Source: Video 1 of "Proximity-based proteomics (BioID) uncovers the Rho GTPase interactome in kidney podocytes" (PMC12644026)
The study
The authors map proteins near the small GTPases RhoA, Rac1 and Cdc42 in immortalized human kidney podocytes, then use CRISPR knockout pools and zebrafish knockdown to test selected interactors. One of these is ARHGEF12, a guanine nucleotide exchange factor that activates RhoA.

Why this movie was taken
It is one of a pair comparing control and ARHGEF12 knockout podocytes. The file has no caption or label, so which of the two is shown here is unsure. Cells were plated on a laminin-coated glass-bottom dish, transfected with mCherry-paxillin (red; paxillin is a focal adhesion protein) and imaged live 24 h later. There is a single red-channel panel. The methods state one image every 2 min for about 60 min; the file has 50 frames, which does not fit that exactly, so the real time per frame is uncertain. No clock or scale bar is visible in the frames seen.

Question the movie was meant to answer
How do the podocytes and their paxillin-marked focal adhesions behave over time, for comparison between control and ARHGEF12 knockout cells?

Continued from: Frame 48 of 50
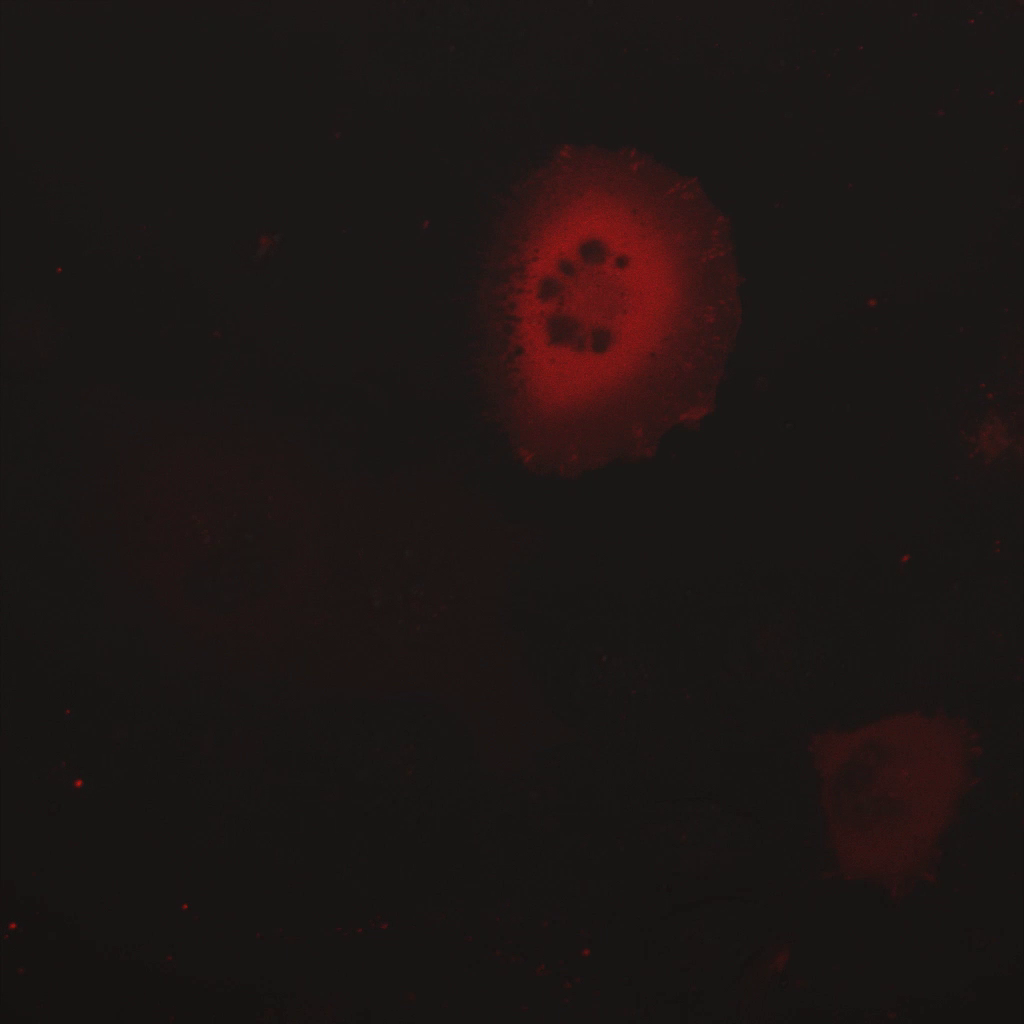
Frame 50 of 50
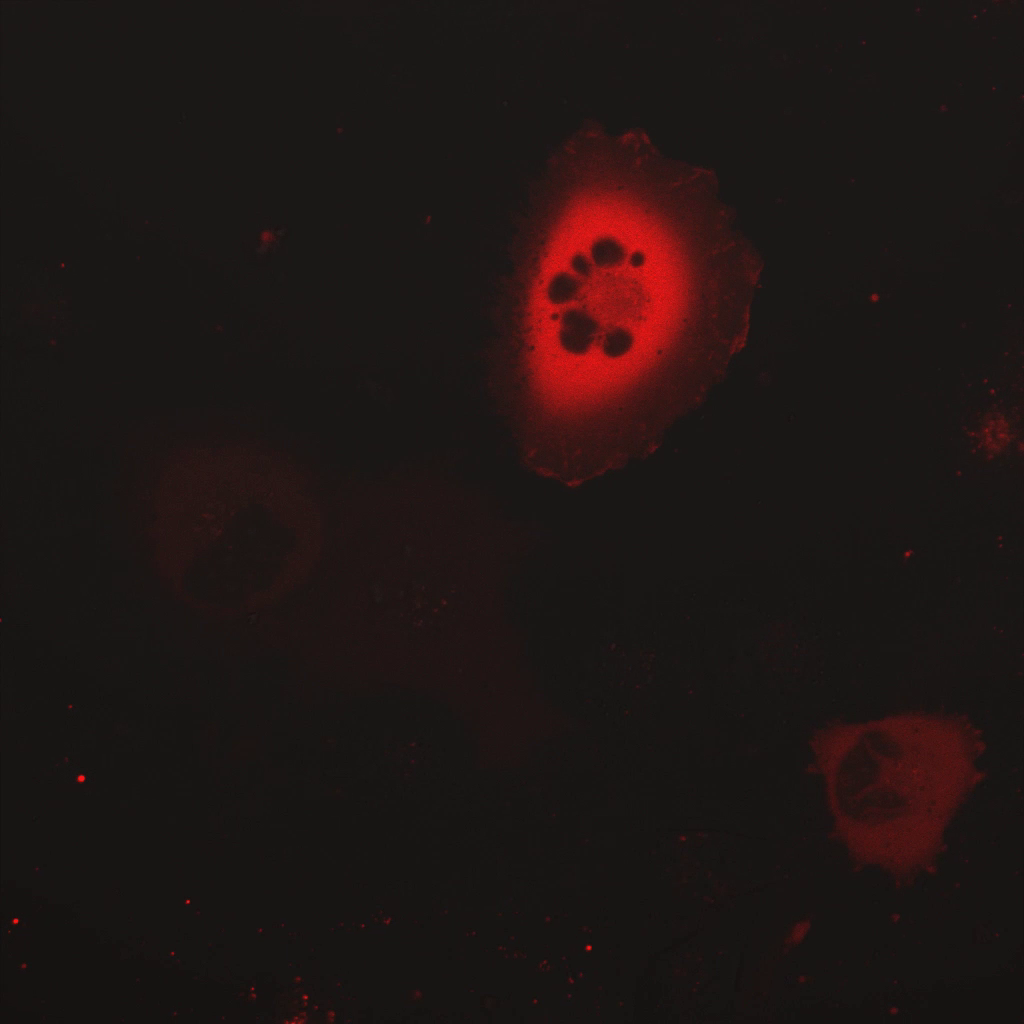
The brightest podocyte keeps moving forward and now spreads sideways, ending as a fan-shaped cell with its long axis across its path. Relative to the debris, the middle of the front advances as a point and then broadens with a paxillin-lined edge, while both lateral ends extend and the nuclear lobes follow. A notch between front and lower flank smooths out as its paxillin-marked corner disappears. Probably, protrusion at the front and sides is being balanced by contraction at the rear, where small vacuoles remain.

The whole field brightens and the nuclear shadows sharpen in all three cells, so a focus or exposure change, not paxillin accumulation, is likely. The granular pocket remains dimmer than the cytoplasm around it, fitting densely packed Golgi or vesicles that exclude cytosol. Some lobes touch, but separate nuclear fragments remain possible.

The dimmer podocyte draws in its lower end and keeps its spiky flank. The clump formed from its old tail keeps sliding toward it at a steady pace without reaching it, so tail recovery is still under way long after the body left. Its nucleus now looks folded around a cytoplasmic cleft. Genotype remains unknown.

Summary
Podocytes grip laminin through integrin adhesions containing paxillin, and move by coordinating protrusion, traction and rear release. Frame times are uncertain: the movie lasts roughly 1 h by the stated duration, or about 98 min at 2 min per frame.

The brightest podocyte first extends its broad front and elongates (frames 1–8). Its rear then retracts in bouts (frames 8–28), leaving retraction fibres, while many paxillin streaks persist in place behind an almost stationary front. The tapered tail is gone by about frame 35, but the rear keeps drawing in. The cell is compact by frame 41, then advances and widens into a fan across its path by frame 50. Overall, its rear travels about three times as far as its front and its spread area falls by about 40%. Actomyosin tension probably drives this, but neither actin nor myosin is labelled.

The dimmer podocyte narrows, then spreads an upper fan rich in new paxillin streaks (frames 14–24). The fan collapses to a strand that breaks loose by about frame 31, and the cell ends compact and four-sided. Its old tail lingers as a strand, then gathers into a clump that slides toward the body (frames 44–50). The faint neighbour draws in its thin margin, mostly late.

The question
The movie answers partly. It shows that these podocytes move, make paxillin-marked adhesions at their edges, and can detach them. The bright cell's front streaks are clearest in frames 14–28. In the dimmer cell a whole adhesion-rich front forms and fails within about 17 frames. Adhesion therefore changes along with polarity, and the two cells behave differently in the same field.

It cannot show what ARHGEF12 does. Neither file names its genotype. The other one (17 frames) shows a single, much brighter podocyte that stays spread with almost no net movement, but one cell per condition, with a partly saturated signal, is no comparison. In other mammalian cells, ARHGEF12 and its relative ARHGEF11 couple Rac-driven protrusion to Rho-driven retraction; depleting either slows protrusion–retraction cycles without abolishing migration [PMC10724141]. Successful detachment therefore does not identify a control. Strong diffuse paxillin, focus and brightness shifts, and uncertain timing prevent reliable measurement of adhesion lifetime, size or intensity.

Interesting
The bright cell's nuclear shadow goes from two large regions (frames 1–14) to rounded lobes around a granular pocket (frames 41–50). The pocket is dimmer than the cytoplasm ahead of it, fitting packed organelles, perhaps the centrosome–Golgi region. The cell in the other file has a shadow that looks divided at first and is later one continuous C, so one lobed nucleus can appear as two. That favours a lobed nucleus here, but multinucleate podocytes are well known in kidney disease [PMC12006314] and some lobes could be vacuoles. Live DNA dye, lamin and Golgi or centrosome markers, imaged in three dimensions, would tell.

Vacuoles change size and collect toward the retracting rear. They might be macropinosomes or swollen endosomes taking up membrane as the cell shrinks, or a transfection effect. I am moderately sure of the remodelling, less of a link to retraction. Fluid-phase dextran, Rab5 or LAMP1 markers and untransfected controls would test it.

The dimmer cell's tail is recovered late: the clump moves toward the body at a steady pace while debris beside it stays fixed. I am fairly sure of the movement, and only moderately sure that a thin tether pulls it; a detached fragment that contracts or crawls is the alternative. A membrane marker, severing the thread with a laser, and inhibiting ROCK or calpain would test this.

